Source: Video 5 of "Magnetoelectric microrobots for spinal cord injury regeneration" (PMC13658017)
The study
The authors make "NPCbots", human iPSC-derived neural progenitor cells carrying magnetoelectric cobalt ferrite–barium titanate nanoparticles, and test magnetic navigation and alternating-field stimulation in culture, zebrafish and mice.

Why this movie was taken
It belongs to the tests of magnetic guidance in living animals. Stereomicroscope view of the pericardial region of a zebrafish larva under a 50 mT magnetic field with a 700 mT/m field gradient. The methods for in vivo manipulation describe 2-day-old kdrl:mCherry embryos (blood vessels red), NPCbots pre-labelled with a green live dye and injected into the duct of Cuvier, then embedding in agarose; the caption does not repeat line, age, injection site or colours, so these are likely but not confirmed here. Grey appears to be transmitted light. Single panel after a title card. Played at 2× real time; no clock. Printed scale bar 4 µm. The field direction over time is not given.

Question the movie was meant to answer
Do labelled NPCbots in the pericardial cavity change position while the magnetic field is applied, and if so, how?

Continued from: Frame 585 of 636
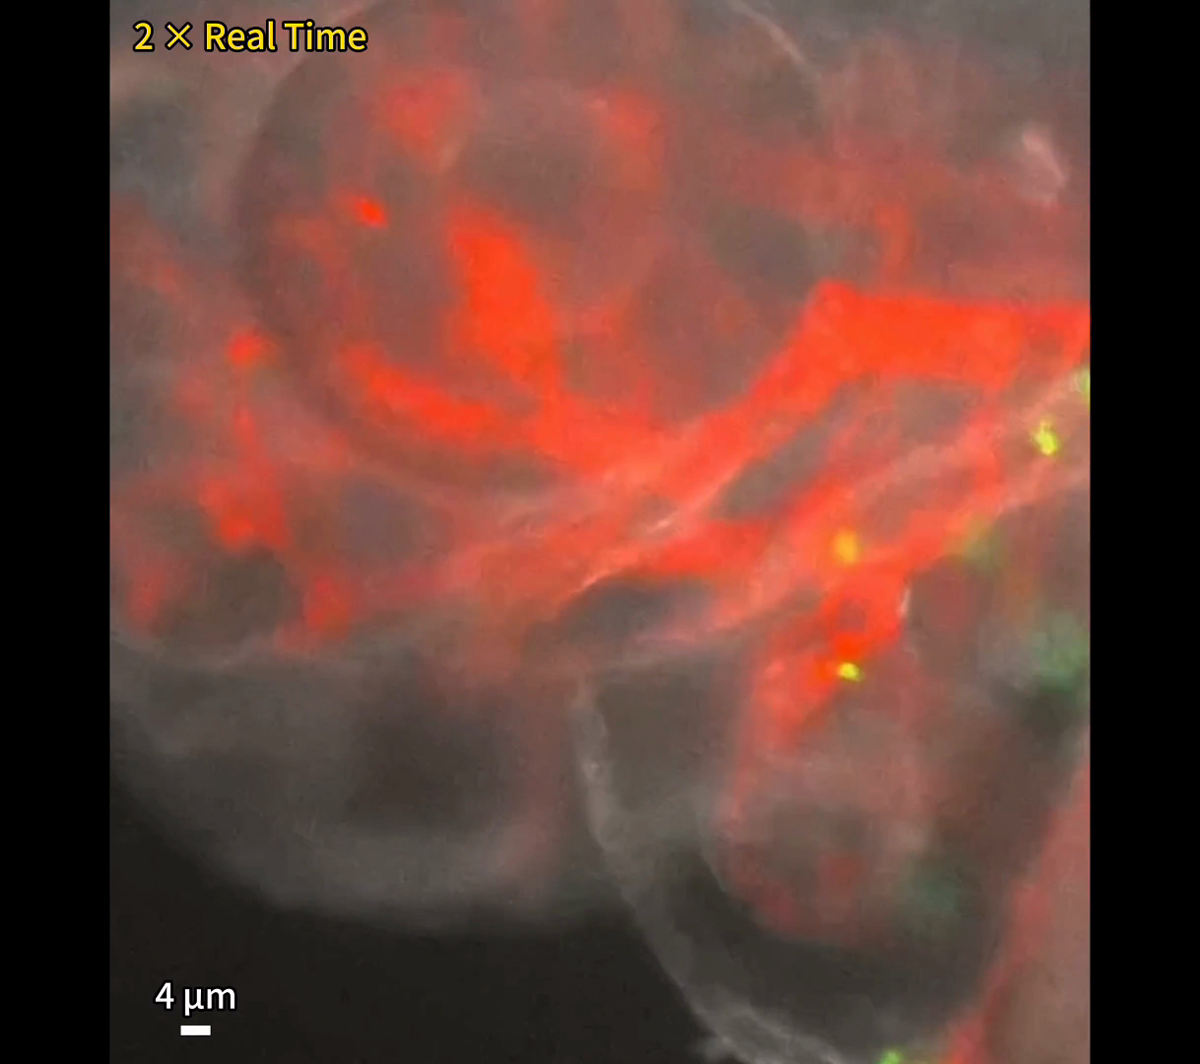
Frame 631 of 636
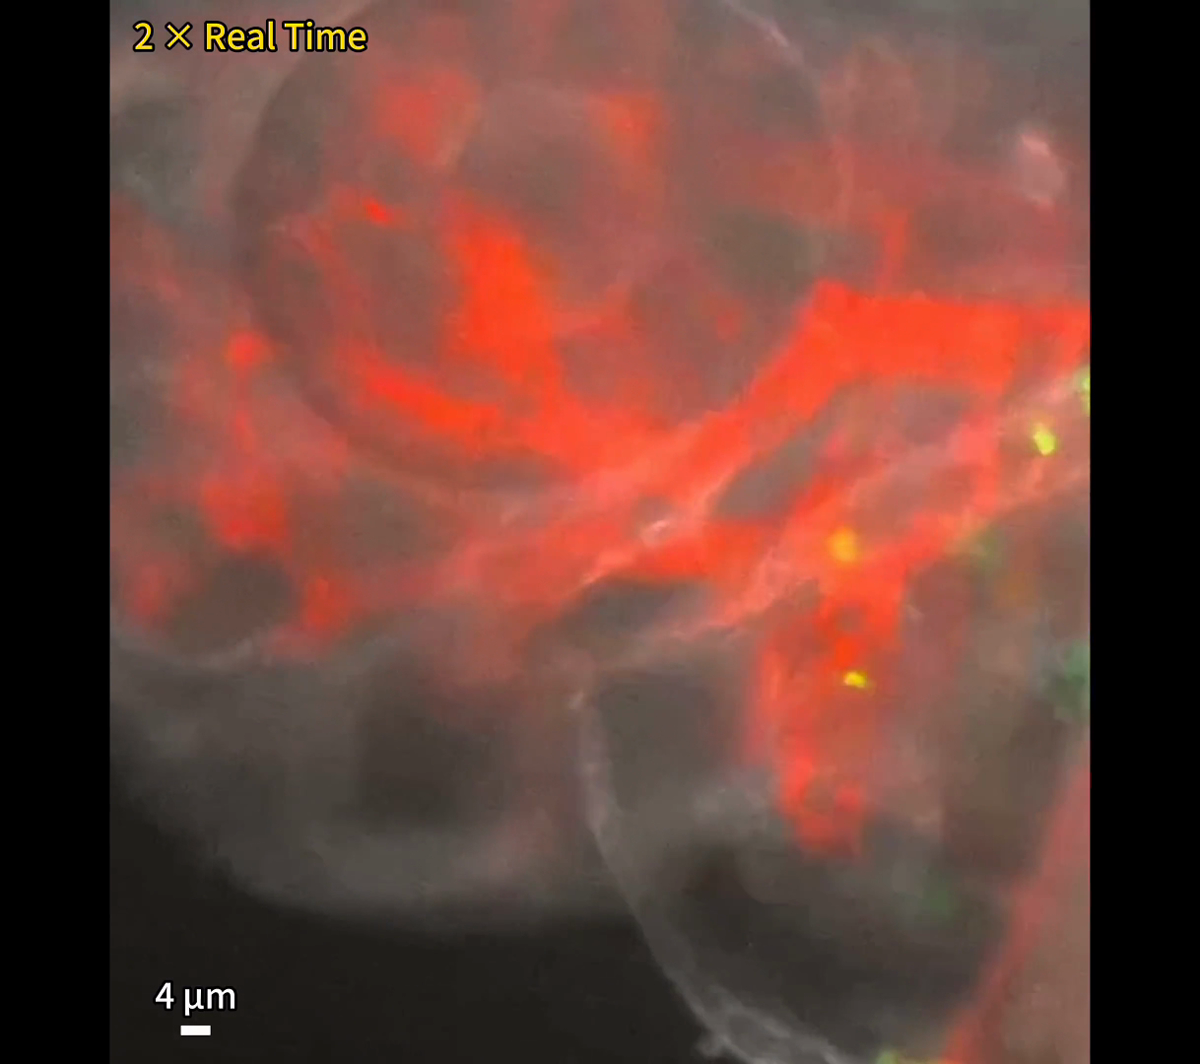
The ventricle keeps beating while no sharply focused NPCbot crosses the pericardial cavity. The chamber goes from a wide, pale sac to a dense endocardial column, refills, and ends narrowed again, with beats probably missed between views. The cell that sank behind the heart cannot be separated from the blurred labelled patch there. That patch shifts tailward and is partly lost at the edge of view, so the cell may have lodged, moved deeper or left. The fainter patch near the ventricle's tip hardly moves, so it is probably anchored or sheltered from flow.

The lower held NPCbot sits more dorsally when the ventricle is wide and more ventrally when it is narrow, while the upper one stays put. This link holds whichever beat each image came from, and it supports loose attachment to heart wall.

With no field marked, this ending adds no test of steering. The best evidence remains the rises and falls of the circled, probably paired, NPCbots after each marked reversal. It is tempered by roaming before and after the markings, pauses without a marking and one contrary displacement.

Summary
NPCbots are human neural progenitors whose magnetic particles let an external field move the whole cell. Here some are loose in the larva's pericardial cavity, probably suspended in fluid stirred by the beating heart. There is no clock, so times are frame numbers.

Before any field was marked (frames 59–165), free cells roamed around the heart within seconds, too fast for crawling, though two also held their places for several images (147–159). Two circled cells then drew together (by 225), and a single body with about twice the label signal of either appeared high in front of the heart (231), so they had probably joined. This pair rose dorsally (by 249), dropped ventrally (by 301), rose (by 357), dropped (by 385) and rose again (by 415), each time within one or two new images of the marked field's change. Between moves it held position while the ventricle changed shape. At 443–457 it appeared low in the cavity, partly during a shift of larva or view and against the last marking. Without markings (from 457), single cells roamed again, the pair had probably separated (by 505), and one cell sank out of focus behind the heart (529–585). Two NPCbots overlapping heart and vessels stayed held, and the ventricle kept beating to the end.

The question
Yes, with limits. Labelled NPCbots clearly change position, and while the field was marked one labelled body, probably two joined cells, moved up and down across several cell lengths, following all five marked directions (frames 225–415). Each move was followed by a steady hold until the next reversal, a pattern heart-driven flow alone is unlikely to give.

The movie does not prove magnetic control. Free cells also roamed and sometimes held still without markings (59–165, 467–585), one displacement opposed the marking (443–449), and no field-off or particle-free control is shown. The marked gradient stayed headward, so it alone does not set the reversals. New images come only about every six frames, probably near one per heartbeat, so heart phase cannot be used to separate flow from field. Pauses and a doubtful scale bar prevent reliable speeds.

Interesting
First, the pair travelled mainly along the reversing field marking while the marked gradient stayed constant. The authors' companion movies behave alike: NPCbots in PBS travel along the marked field, and those in the dorsal aorta reverse with its arrow while the marked gradient stays fixed. Two mechanisms fit. Moments that follow the field would flip the force in a fixed gradient, since force depends on both (PMC8895130); a moment that failed to follow would not. Alternatively a rotating field, as stated for the aorta movie, could roll cells along a surface, as it does joined two-sphere microrobots (PMC9321327). Confidence in the pattern is moderate to high, in the cause low. Mapping the local field and switching field, rotation and gradient separately would test this.

Second, two NPCbots probably joined when the field marking appeared and came apart after it disappeared. The doubled label signal, two-lobed outline and later return of single cells at half the signal support this; magnetic attraction is the likely cause. A pair would feel more pull than one cell, so the response may not represent a single NPCbot. The pair did not line up with the marked field, whereas elongated NPCbots in the PBS movie do, and its tilt had no consistent link to ventricle shape over all the holds. Confidence is moderate. Two-colour labelling of cells and field on–off cycles would test it.

Third, two NPCbots overlapping the heart and vessels stayed held; the lower one sat more ventrally when the ventricle was contracted, the upper did not. They may adhere to heart wall, be lodged within it or carry fewer particles. Confidence is high that they are held, low on why. Three-dimensional imaging with a heart-wall marker and per-cell particle measurements would separate these.

